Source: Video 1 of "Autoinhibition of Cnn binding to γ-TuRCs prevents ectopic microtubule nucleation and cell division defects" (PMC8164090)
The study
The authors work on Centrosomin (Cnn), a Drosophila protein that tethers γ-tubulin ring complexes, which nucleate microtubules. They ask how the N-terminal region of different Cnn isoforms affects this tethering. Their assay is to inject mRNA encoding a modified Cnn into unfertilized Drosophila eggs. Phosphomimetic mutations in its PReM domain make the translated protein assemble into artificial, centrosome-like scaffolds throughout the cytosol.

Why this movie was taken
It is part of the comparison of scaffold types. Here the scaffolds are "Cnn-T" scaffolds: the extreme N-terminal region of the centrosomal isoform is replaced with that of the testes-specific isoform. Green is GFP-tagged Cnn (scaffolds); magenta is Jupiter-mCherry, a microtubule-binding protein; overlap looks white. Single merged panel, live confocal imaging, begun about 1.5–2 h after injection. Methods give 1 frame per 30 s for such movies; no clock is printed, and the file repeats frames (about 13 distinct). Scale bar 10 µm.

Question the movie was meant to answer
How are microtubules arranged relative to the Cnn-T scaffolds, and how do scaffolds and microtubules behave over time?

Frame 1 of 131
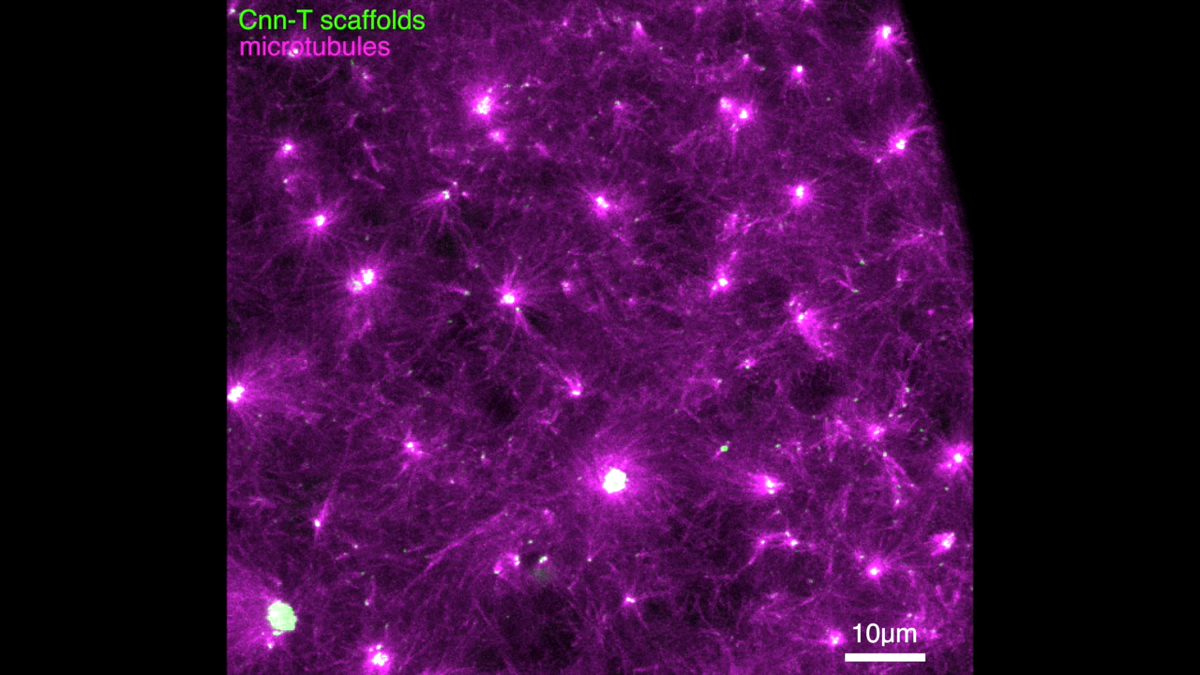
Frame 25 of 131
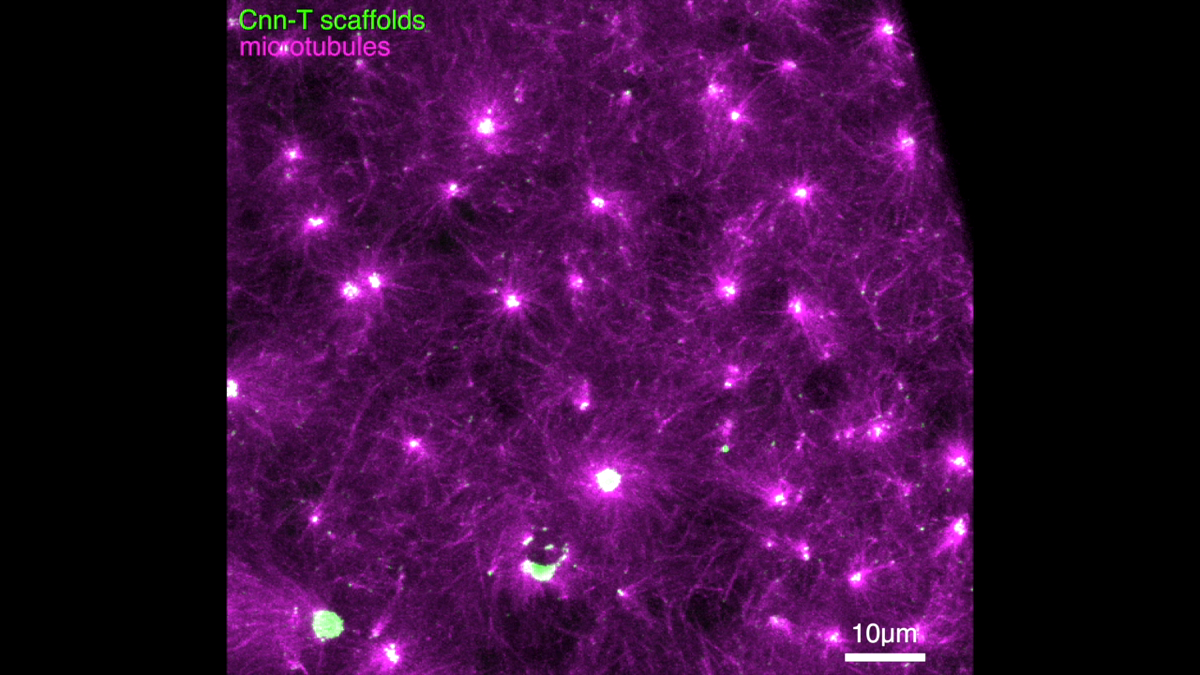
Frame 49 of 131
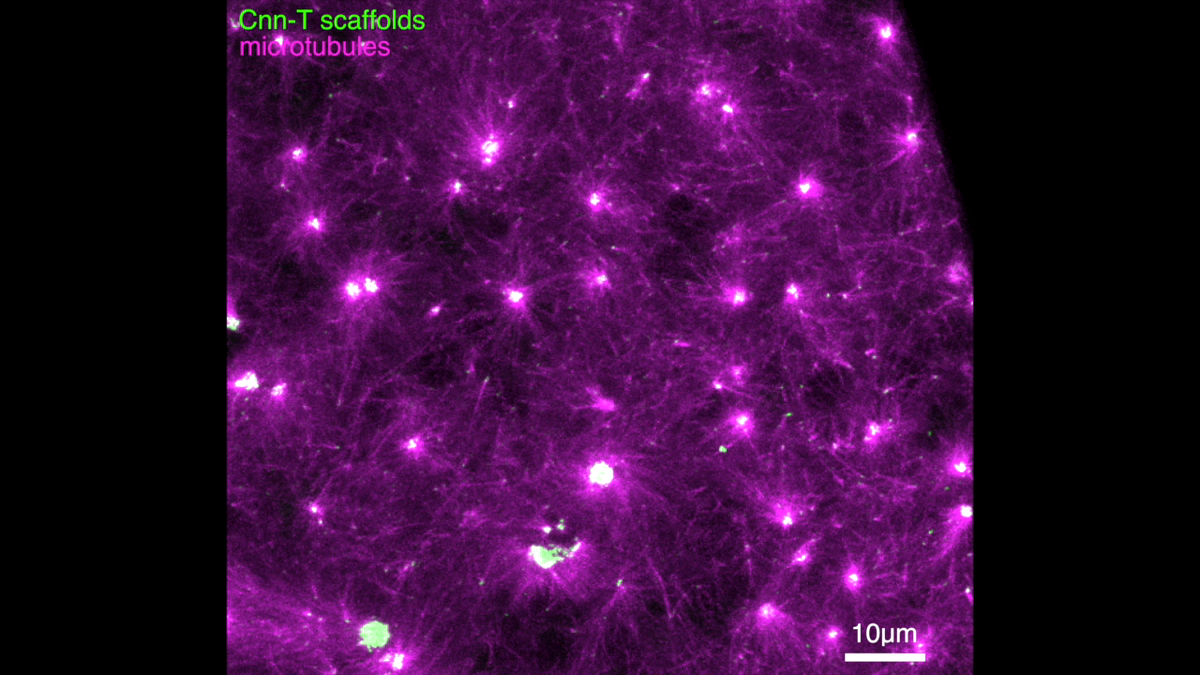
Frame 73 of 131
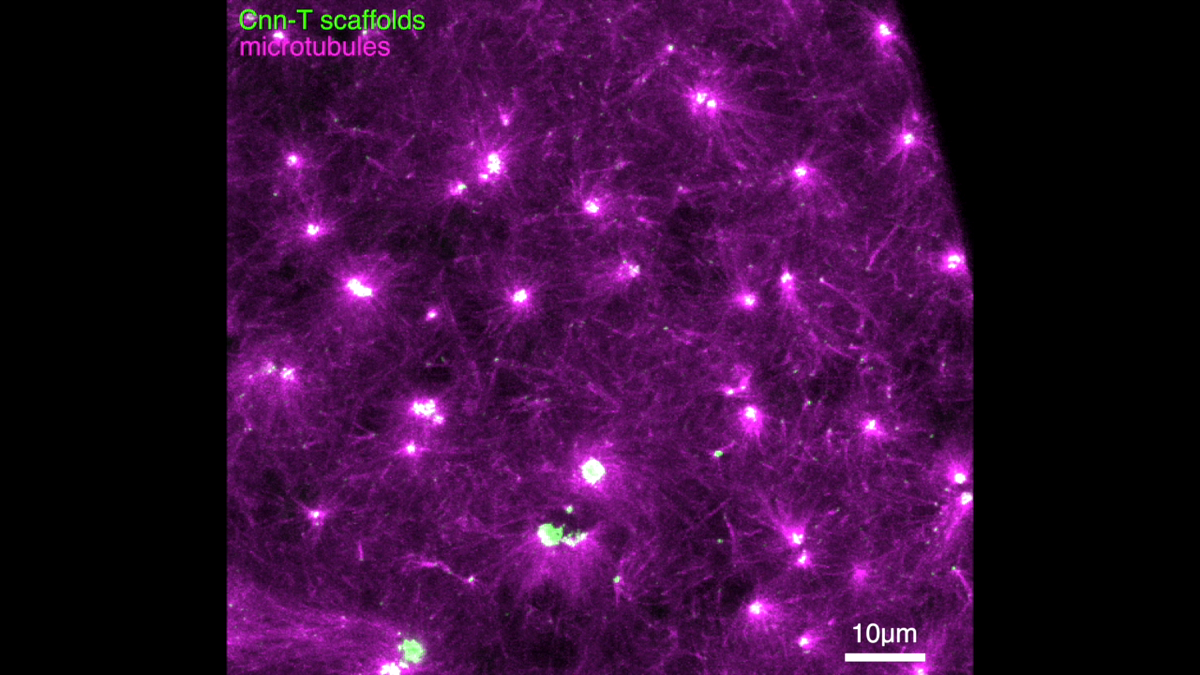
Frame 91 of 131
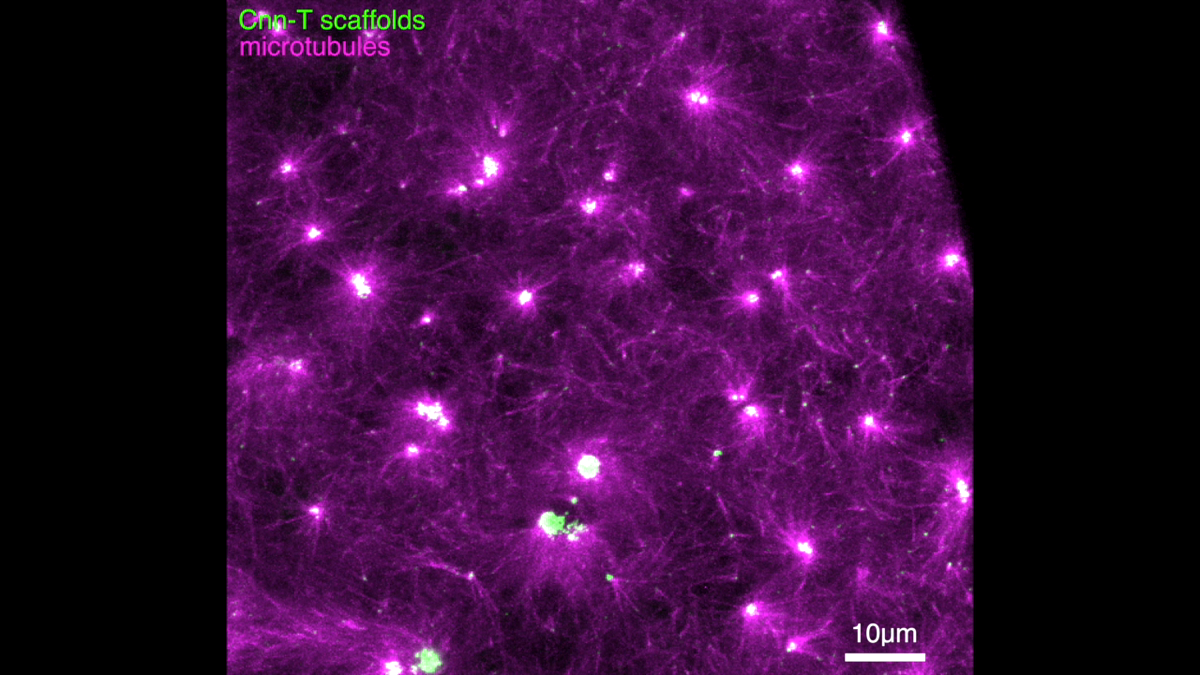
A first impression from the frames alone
Asters made by Cnn-T attract and coalesce, so the field coarsens. Frames: at least five neighbouring pairs approach to near-contact, and several then share one Jupiter focus. In the two best-followed pairs both partners move inward during the last step. Established: centrosomal asters in Drosophila explants repel each other (PMC10911390). Inference: minus-end-directed sliding of overlapping fibres may outweigh repulsion for these artificial organisers, or fibres on the outer sides may push partners together. Pairs were noticed rather than sampled, so a general bias towards approach is not yet shown.

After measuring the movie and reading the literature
Artificial centrosomes in a fly egg draw together
In one fly egg filmed for about five minutes, 14 of 20 neighbouring pairs of man-made centrosome-like clumps moved closer on average and about eight pairs joined, but whether they pull on each other is untested.

The tests that would settle this cannot be run here: there is no motor inhibition, colcemid, inert bead or Cnn-C time-lapse, and only one egg at this scale. The approach bias also does not clearly repeat in Videos 2 and 3. What follows is a description of one egg.

Cnn-T scaffolds act as artificial centrosomes that carry microtubule asters. The first reader noticed neighbours moving together; I asked whether this holds when pairs are sampled rather than noticed. The file has eleven real frames. I segmented every scaffold and linked 44 usable tracks. Among pairs 3-9 µm apart, separation shrank by 0.47 µm per step; randomly rotated tracks gave zero. Fourteen of 20 pairs approached on average, against 26 of 53 at 9-16 µm. Removing smooth flow changed little, and time reversal reversed the sign. Crops show about eight joinings, several ending in one Jupiter focus, and no clear splitting.

Evidence against is substantial. Fourteen of 20 is borderline, and resampling whole tracks gives intervals that just reach zero at four of five detection settings. Start-to-end change was even, five approaching and five separating. Two pairs parted by 7-10 µm. Approach below 3 µm was not significant. Scaffold number hardly fell, because others entered focus, so coarsening of the field is not established.

Is it attraction? The range resembles aster overlap. Videos 2 and 3, with sparse microtubules most of the time, show equally mobile scaffolds with little or no bias. That fits a microtubule-dependent cause, but equally a failure to repeat, because those movies are not matched controls. In three of seven convergent pairs one partner did all the approaching, which fits lopsided asters propelling themselves and then sticking. Mutual pulling and minus-end-directed sliding remain inference.

The paper already says of Video 1 that scaffolds 'could merge as well as be quite mobile'; Figures 1 and 3 and the review history, searched by keyword, add no tracking or bias. Dynein-driven coalescence of centriole-free PCM clusters is known in human cells, and scaffolds of the human homologue cluster with HSET in vitro without fusing. So this is a new case of a known kind. What is left is a range and rate in one egg, and a contrast with Drosophila explant asters, which repel except below about 3 µm, across different laboratories and preparations.

Decisive step: track z-stacks of several eggs, Cnn-T against Cnn-C, with colcemid and with dynein or Ncd blocked.

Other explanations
1. Self-propelled lopsided asters that collide and stick (about 25%): for, the paper says one-sided scaffolds are the mobile ones, and one-partner approach in 3 of 7; against, chance collision predicts no approach bias at 3-9 µm. 2. Local cytoplasmic flow or network contraction (about 13%): for, no passive tracer could be followed, so not excluded; against, bias survives affine and quadratic flow removal, none at 9-16 µm. 3. Sampling chance or tracking artefact in one egg, including focus entry and threshold splitting (about 12%): for, track-bootstrap intervals touching zero, 14 of 20 pairs, even start-to-end count; against, time reversal and joinings clear by eye. 4. Growth until touching: area rises, but centroids close by up to 11 µm, so not the main cause. Cnn-Cnn sticking may hold joined scaffolds but cannot act at 5-9 µm (inference).

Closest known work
PMC8164090 (opened): states merging for this very movie; no measurement found. PMC9307276 (passages opened), nearest mechanism: human PCM clusters with attached microtubules coalesce by dynein, shown with inhibitors; differs in species and organiser. PMC12273628 (opened): human CDK5RAP2 scaffolds with gamma-TuRC and HSET cluster with ATP but do not constrict or fuse. PMC10911390 (passages opened): Drosophila explant asters repel, with weak attraction below 3 µm; opposite to the bias here at 3-9 µm. PMC9910410 (passages opened): free MTOCs in unfertilized D. ananassae eggs suggested to coalesce into spindle poles; fixed material. PMC4764591 and PMC4501430: abstracts only. Left as new: only a range and rate for the approach in one egg.

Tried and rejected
Start-to-end pair change gave no bias (5 against 5); it stops at merging and keeps pairs that leave range, so I preferred step-wise change, but it remains counter-evidence. Apparent approach at 30-50 µm vanished after affine correction. First V2/V3 segmentation failed, redone. Coarsening by falling number rejected. Bare-dot control rejected as too small.

